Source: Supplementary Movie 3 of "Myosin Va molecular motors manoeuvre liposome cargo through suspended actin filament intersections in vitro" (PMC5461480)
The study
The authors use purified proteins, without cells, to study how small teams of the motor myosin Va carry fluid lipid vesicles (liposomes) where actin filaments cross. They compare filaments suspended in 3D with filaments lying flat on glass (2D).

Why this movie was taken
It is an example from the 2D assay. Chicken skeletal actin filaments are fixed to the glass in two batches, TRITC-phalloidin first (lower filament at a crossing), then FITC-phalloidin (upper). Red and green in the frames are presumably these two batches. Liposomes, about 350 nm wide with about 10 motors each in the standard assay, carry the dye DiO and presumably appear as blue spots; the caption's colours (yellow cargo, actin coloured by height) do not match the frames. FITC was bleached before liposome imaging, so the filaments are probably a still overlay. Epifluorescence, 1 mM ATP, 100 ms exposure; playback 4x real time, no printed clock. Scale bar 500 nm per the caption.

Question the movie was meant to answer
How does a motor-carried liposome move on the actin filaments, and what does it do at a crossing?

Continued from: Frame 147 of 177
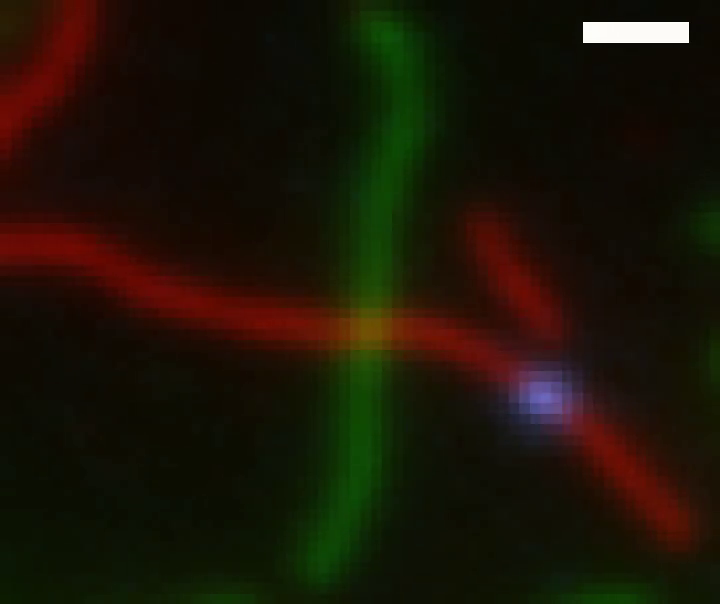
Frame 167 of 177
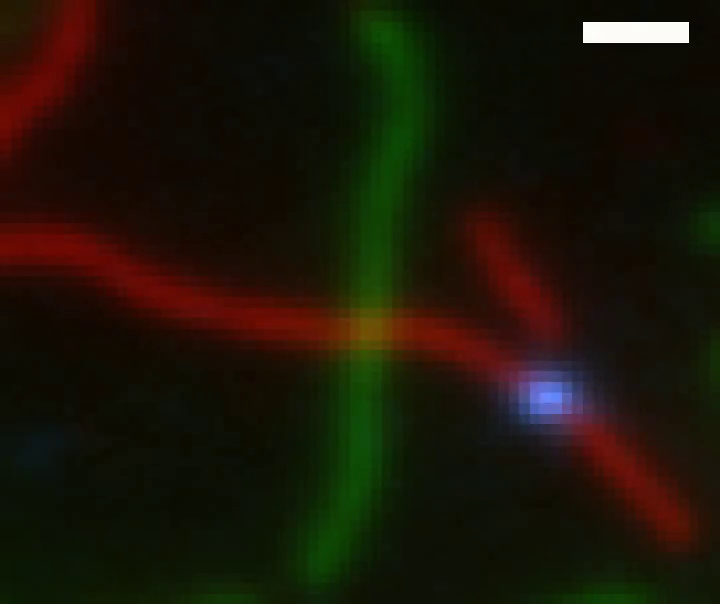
The liposome has stalled again on the TRITC filament: its myosin Va motors hold on but make no net progress. Its DiO centre shifts by only about 30 nm, less than one motor step, over 20 frames. At 100 ms per frame that is 2 s, time for roughly 700 nm at its earlier best pace. My earlier reading that the load had largely let go was therefore premature, or true only briefly.

The motors have not run out of track, since the TRITC filament continues for some 800-900 nm ahead. The cargo has halted roughly 100 nm short of where the faint liposome sat, and its DiO spot is slightly longer along the track than it was at the crossing, so that vesicle may still be bound there within the cargo's signal. A local actin defect or sticky patch could have stopped both. A tether to the short TRITC filament still gains no support without a sideways pull.

The DiO spot brightens during the stall, by about a fifth in the last frame alone, without becoming smaller. Sharper focus alone would have narrowed it. A dim spot away from any filament is probably a liposome drifting in solution.

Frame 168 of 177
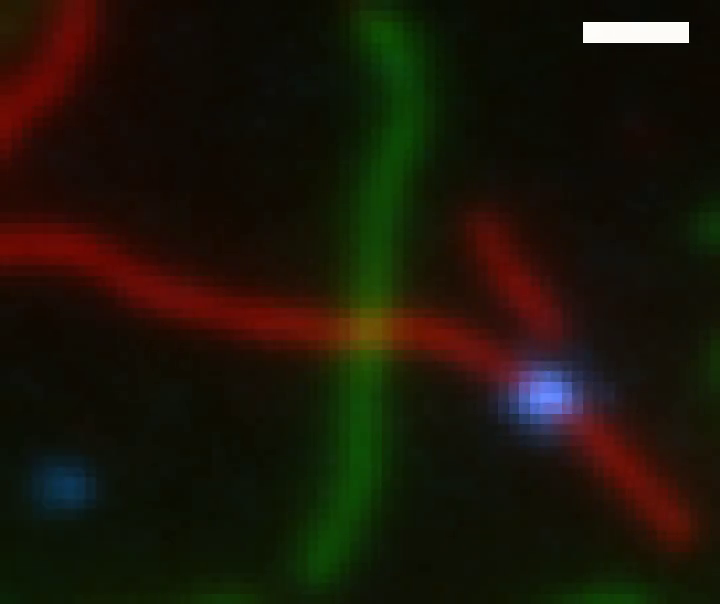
The walking liposome remains stalled on the TRITC filament. Its DiO centre shifts by only about 15 nm, well under one myosin Va step, so one more frame does not reveal what is holding it.

The change is elsewhere: another liposome probably diffuses down toward the glass. The dim DiO seen in the last frame becomes a clear spot about 200 nm away. If these are the same vesicle, a move that size in one 100 ms exposure would be about 2 µm/s, several times faster than myosin Va walks, but easily within free diffusion for a 350 nm vesicle. It lies roughly 0.8-1 µm from any visible filament, too far for its motors to reach actin. The spot is compact, although a freely diffusing vesicle should smear over several hundred nanometres in one exposure, so it may be briefly slowed near the surface or stuck to it. One frame cannot tell.

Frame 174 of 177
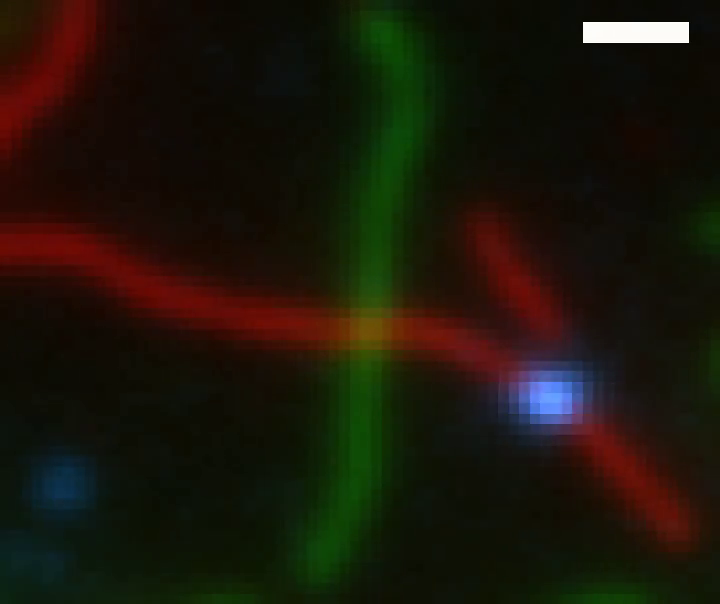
The walking liposome stays stalled on the TRITC filament, with its myosin Va motors holding on but making no net progress. Its DiO centre shifts by only about 15 nm, so the hold now approaches 2.7 s at 100 ms per frame. Its DiO, though, brightens unevenly and the spot widens by about a tenth, leaving it roughly half brighter than 0.8 s earlier. A vesicle cannot make dye, and better focus would not widen the spot, so another liposome has perhaps come to rest on or beside it. Part of the rise may be haze from liposomes out of focus, because the background and the other vesicle also brighten slightly.

The newly arrived liposome turns out to be held near the glass, although no visible filament lies within its motors' reach. Its DiO wavers by about 50 nm and blurs and sharpens, yet remains in place for all 0.6 s, when free diffusion should carry a 350 nm vesicle over a micrometre. My suggestion that it might be only briefly slowed now looks unlikely; it has probably stuck to the surface, or to actin too faint to see. If vesicles can stick to glass here, surface adhesion becomes another possible cause of the cargo's stall and the faint liposome's immobility.

Diffuse DiO appears near the held vesicle at the end, probably another liposome out of focus.

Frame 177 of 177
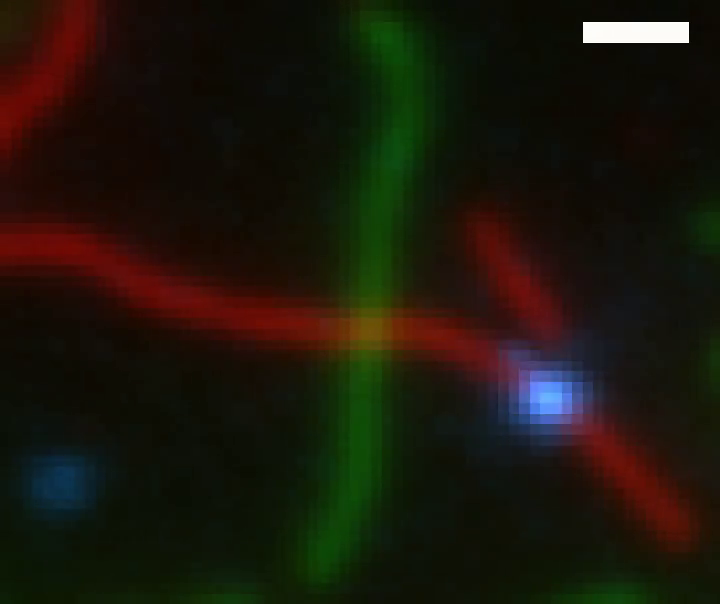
The liposome ends the movie still stalled on the TRITC filament, its myosin Va motors bound but not advancing. Its DiO centre shifts by about 20 nm or less, and at 100 ms per frame the hold now totals about 3 s, with track still ahead, so the cause stays unresolved between a hidden roadblock, a tether and surface adhesion.

The cargo's DiO stays bright and broad, and faint shoulders show beside it: one some 350-400 nm to the side in the next-to-last frame, another about 250 nm behind it in the last. Other liposomes are probably brushing past or gathering at the stalled one; one frame each cannot show binding. The vesicle off the filaments stays put, supporting adhesion, while the diffuse DiO beside it shifts and vanishes, as expected of a liposome drifting in solution.

Overall, this cargo approached on the presumed upper filament, stalled at the crossing for over 5 s, then turned onto the presumed lower one and ended about 900 nm away in fits and starts. That fits a tug-of-war tipped by motor detachment, though engaged motors were never seen directly.

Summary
Myosin Va motors, about ten per liposome, convert ATP hydrolysis into steps toward a filament's barbed end. In a fluid membrane they can move, so one vesicle may engage two filaments at once. Times assume one 100 ms exposure per frame. In the first 2 s, a liposome was captured on the presumed upper, FITC filament and moved about 300 nm to the crossing, with one pause. It stayed there until roughly 7.6 s, shifting by about one motor step at a time; near 4 s it slipped back about 40 nm along FITC and then shifted about 25 nm along TRITC. It then moved onto the presumed lower, TRITC filament, hesitated about one vesicle radius plus a motor's reach away, and broke free by 9 s, moving at about 350 nm/s and briefly faster (single unloaded myosin V: about 500 nm/s, PMC7211485). From about 10 s it slowed and stalled, crept toward a faint liposome that stayed put, briefly sped up near 14.5 s as the two signals merged, then stalled for the last 3 s, about 900 nm from the crossing with track still ahead. Its DiO rose by about half in the last second. Opposing pulls probably caused the long hold at the crossing; the later stalls are unexplained.

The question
The movie answers this partly. It clearly shows one outcome: the liposome moves along one filament (frames 2-20), pauses at the crossing for over 5 s (frames 20-76), then turns onto the other filament and leaves (frames 76-99). Movement is intermittent on both filaments. In the paper's Movie 4, which appears to show the same crossing, another liposome approaches along FITC in the same direction, waits about 1.7 s (at the same assumed rate) just short of TRITC, then goes straight across. So FITC's barbed end probably does lie beyond the crossing, its track there is passable, and the same junction can give either outcome. The mechanism is less clear. A long hold, small shifts and an abrupt one-way exit fit a tug-of-war; in simulations it ends when one group of motors detaches completely (PMC3573032). But no motors are visible, and temporary sticking to the glass could look similar. Filament order and polarity are inferred. Two vesicles cannot show how often liposomes turn, go straight, stall or detach, or how 2D compares with 3D.

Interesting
First, the cargo stalls on a single filament, far from the crossing (frames 103-142 and 147-177). A faint bound liposome ahead, motors reaching the short TRITC filament's end, or surface adhesion could hold it. The faint liposome never moved, yet the cargo closed from about 350 to 100 nm of it and sped up while doing so, which argues against a simple head-on block. The stall is clear, the cause uncertain. Two-dye liposomes would show whether a second vesicle is hidden in the cargo's signal; sparser vesicles and isolated filaments would separate the causes.

Second, the turn seems to happen in two stages, with a hesitation 200-240 nm from the FITC axis (frames 79-85). A last FITC-bound motor could be the tether. My confidence is low to moderate, from one event. Labelled motors, or many turns tracked at higher precision with varied motor number, could test it.

Third, a liposome stays put away from any visible filament (frames 168-177), probably through surface adhesion, although dim actin is possible. Confidence is moderate. The stalled cargo brightens and broadens over the same frames, perhaps because another liposome settles on it; confidence is low, since background haze rises too. Motor-free liposomes and better-passivated glass would show whether adhesion also lengthens pauses at crossings.

